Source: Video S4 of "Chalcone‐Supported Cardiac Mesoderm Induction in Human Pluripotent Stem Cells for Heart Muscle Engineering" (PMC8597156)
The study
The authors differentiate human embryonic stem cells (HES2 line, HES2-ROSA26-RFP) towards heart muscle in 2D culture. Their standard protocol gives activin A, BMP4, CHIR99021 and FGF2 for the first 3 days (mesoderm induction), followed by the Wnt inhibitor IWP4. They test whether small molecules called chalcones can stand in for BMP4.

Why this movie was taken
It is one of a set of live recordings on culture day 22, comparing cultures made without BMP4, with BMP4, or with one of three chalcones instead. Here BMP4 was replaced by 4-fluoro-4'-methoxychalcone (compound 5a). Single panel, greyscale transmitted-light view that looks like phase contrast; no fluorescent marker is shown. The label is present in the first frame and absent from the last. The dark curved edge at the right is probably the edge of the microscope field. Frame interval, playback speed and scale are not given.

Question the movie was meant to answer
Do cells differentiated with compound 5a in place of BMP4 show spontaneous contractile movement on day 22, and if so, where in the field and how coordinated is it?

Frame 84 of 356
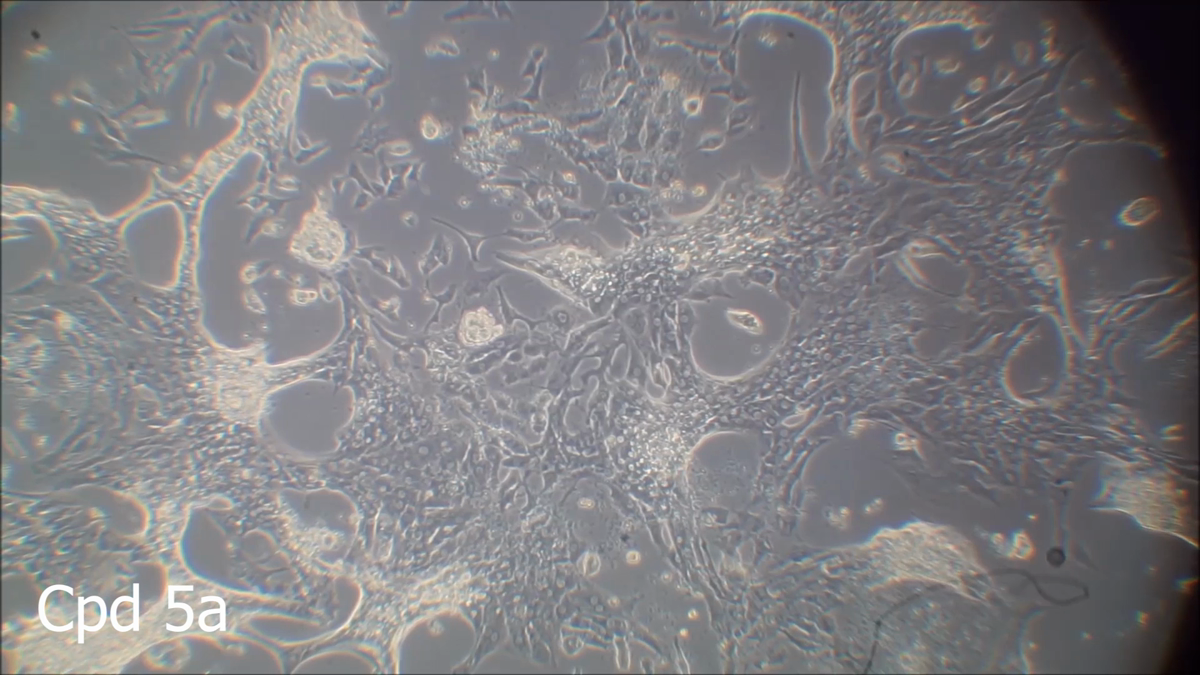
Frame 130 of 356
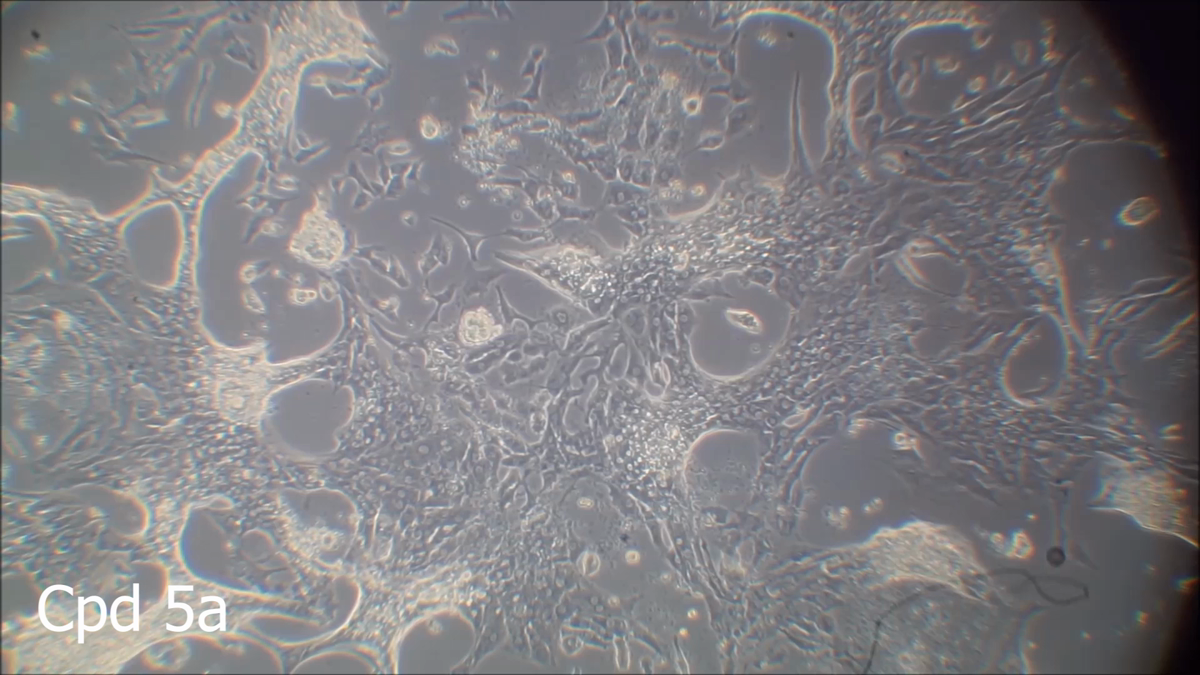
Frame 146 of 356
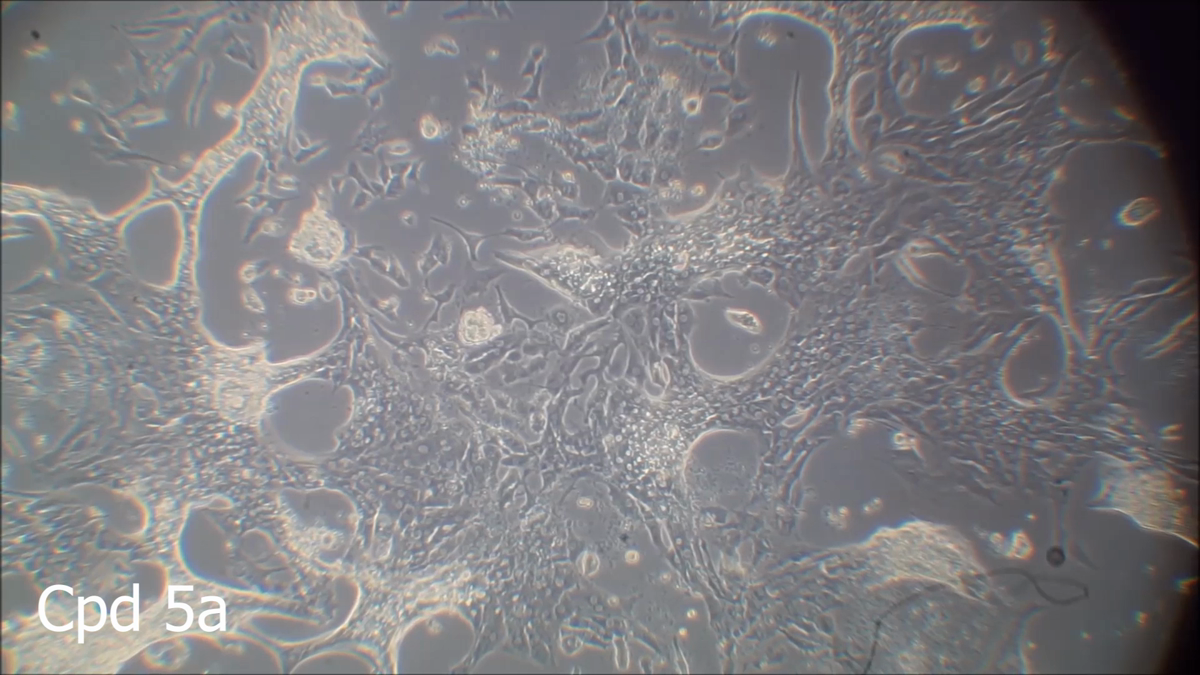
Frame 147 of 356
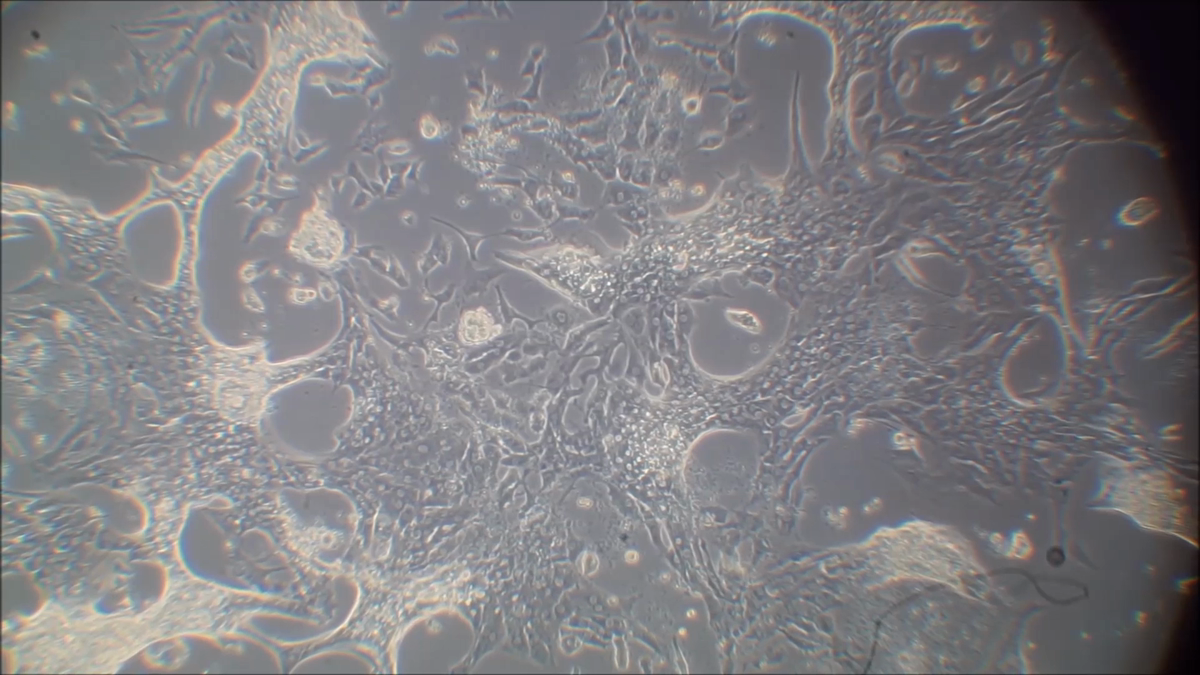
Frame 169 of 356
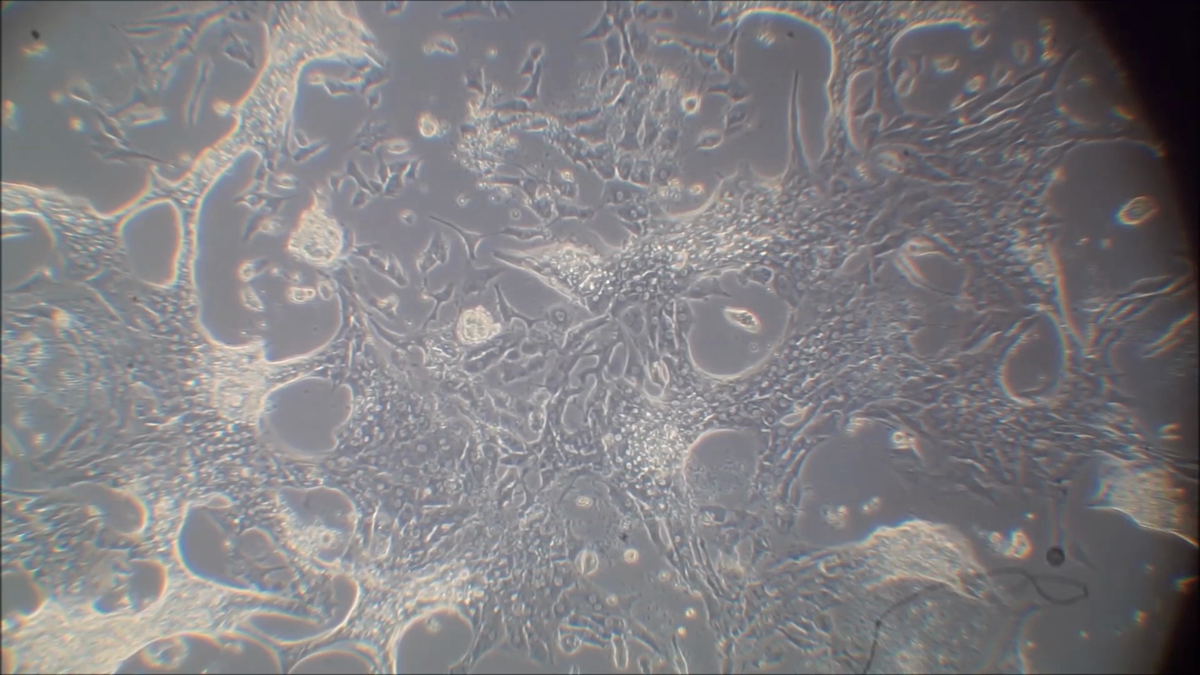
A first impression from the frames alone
Wenckebach-like sequence at one cluster: late response, dropped beat, then an earlier response after the long pause. The frame measurements in the notes show that this mound joined beat 1 last, after the left-hand sites, and did not respond to beat 2. In beat 3 it reached half shortening near frame 325, before the left-hand junction (about 328) and the lower-left sheet (about 331). Its place in the sequence therefore changed, although the main right-centre-left order did not. Established knowledge: in a weakly coupled or poorly excitable pathway, conduction delay grows, a beat fails, and delay shortens after rest. Inference: a long delay, a failure and a shorter delay after 157 frames of rest fit such block better than permanent disconnection. It could reflect a sudden widening of tissue at the mound's entrance, poor coupling, or slow recovery of its own cells. With three beats, chance or a slow independent pacemaker in the mound remains possible.

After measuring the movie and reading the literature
Two slow-relaxing patches miss one beat
In a dish of human stem-cell heart muscle, two dense patches joined the first and third beats but missed the second (one missed beat of three); both also stayed contracted longer than the ten other measured sites, so slow recovery is a likely but untested cause.

The deciding tests, voltage or calcium recording and stepped pacing over many beats, cannot be run on this material. What follows rests on one field, three beats and one missed beat.

The main wave starts at the right strands and reaches the left 11-15 frames later, with intervals of 95.5 and then 157.9 frames. After removing camera shift and rotation, the lower-right mound shortens by 1.1 px in beat 1, not at all in beat 2, and by 1.15 px in beat 3, with noise of 0.05 px. The distance between its ends agrees: 1.92, 0.0 and 1.93 px. It follows the right strands by about 17 frames in beat 1 and 8-11 in beat 3. The missed beat and the earlier response are therefore real. One detail was overstated: in beat 3 the mound is ahead of the left junction but only about level with the lower-left sheet.

Two facts were missed. A second patch at the right edge also misses beat 2. And these 2 of 12 regions have the longest beat-1 contractions, 53-60 frames against 25-41 in the ten others. The tissue that fails is the tissue that relaxes last, which suggests slow recovery of its own cells, perhaps with a weak entrance. That cause is inferred.

Several measurements go against a simple reading. The edge patch's lag does not shorten after the long rest (9.6, then 12.2 frames). The patches swap order between beats. Both look relaxed some 20-30 frames before beat 2 should have arrived. Only 6 of 9 main-network sites are slowest in beat 2, by about one frame. Wenckebach periodicity is not shown, since one answered beat cannot reveal progressive lengthening and the rest before it is unknown. I put intermittent block at about 55% and an independent slow rhythm at about 30%.

In 0 of 3 other beating movies did an evident coherent patch miss a beat. Their rhythms are regular, so they are a weak test. The no-BMP4 movie does not beat periodically.

The paper calls the cultures homogeneous beating clusters and plots only culture-level rates; Fig S6 and Fig 7 add no timing. Figs 1-6 and S5 were not opened as images. The nearest opened paper, PMC7523067, already proposes functional block from slow recovery after long action potentials in human stem-cell grafts. What remains is a single in-dish example: a small new case of a known kind.

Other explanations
(1) Independent slow rhythm in one or both patches, about 30%. For: only one mound interval (about 246 frames) and one edge interval (256); mound lag changes; order swaps (edge leads mound by about 7 frames in beat 1, trails by 1.5-4 in beat 3). Against: both patches fall within 17 frames of the main wave's start in 2 of 2 beats they make; with so few events chance cannot be ruled out. (2) Purely geometric block (thin or abruptly widening entrance) with normal cells, about 10%. For: dense patches beside sparse gaps. Against: does not explain long contractions. (3) Passive pulling by neighbours, under 2%: neighbours moved in beat 2 and the mound did not; it relaxes 30 frames later. (4) Camera motion, focus or repeated frames, under 3%: camera jumps near 220-245 leave the mound trace flat; end-to-end distance agrees. Rotation near 320-335 was corrected by affine fit but could add some error to beat-3 lags. (5) Mechanical triggering: not testable.

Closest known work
Nearest opened: PMC7523067 (passages read). Human ES-cardiomyocyte grafts in hearts, coupled 1:1 or not; its discussion speculates that functional block might come from delayed recovery after a preceding long action potential. Same: human ES-derived cardiomyocytes, same proposed cause. Different: graft-host, optical voltage/calcium; here patches within one dish, motion only. Left as new: a single in-dish instance, in a compound-5a culture, where the two patches with longest contraction miss one beat. PMC5339708 (passages read): array mapping of pacemaking and conduction in human ES-cardiomyocyte sheets; no conduction block in passages returned. Not opened, abstracts only: PMC5874259 (source-sink mismatch and functional block), PMC8178324 (synchronised beating in clusters), PMC9299844 (complex contraction in monolayers on rigid plastic). Second-degree and 2:1 block are textbook physiology (established knowledge).

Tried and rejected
Whole-frame shift registration alone is insufficient because the camera rotates. Full-resolution flow returned nothing; half-resolution flow was used. Edge patch as sole feeder of the mound: order reverses in beat 3. Network-wide slowing in beat 2 as support: only 6 of 9 sites, about 1 frame, so not relied on. Coherent skipping patch in other movies: none evident, while the same search finds mound and edge in the main movie. Literature searches found no paper describing this exact case; they match titles and abstracts only.

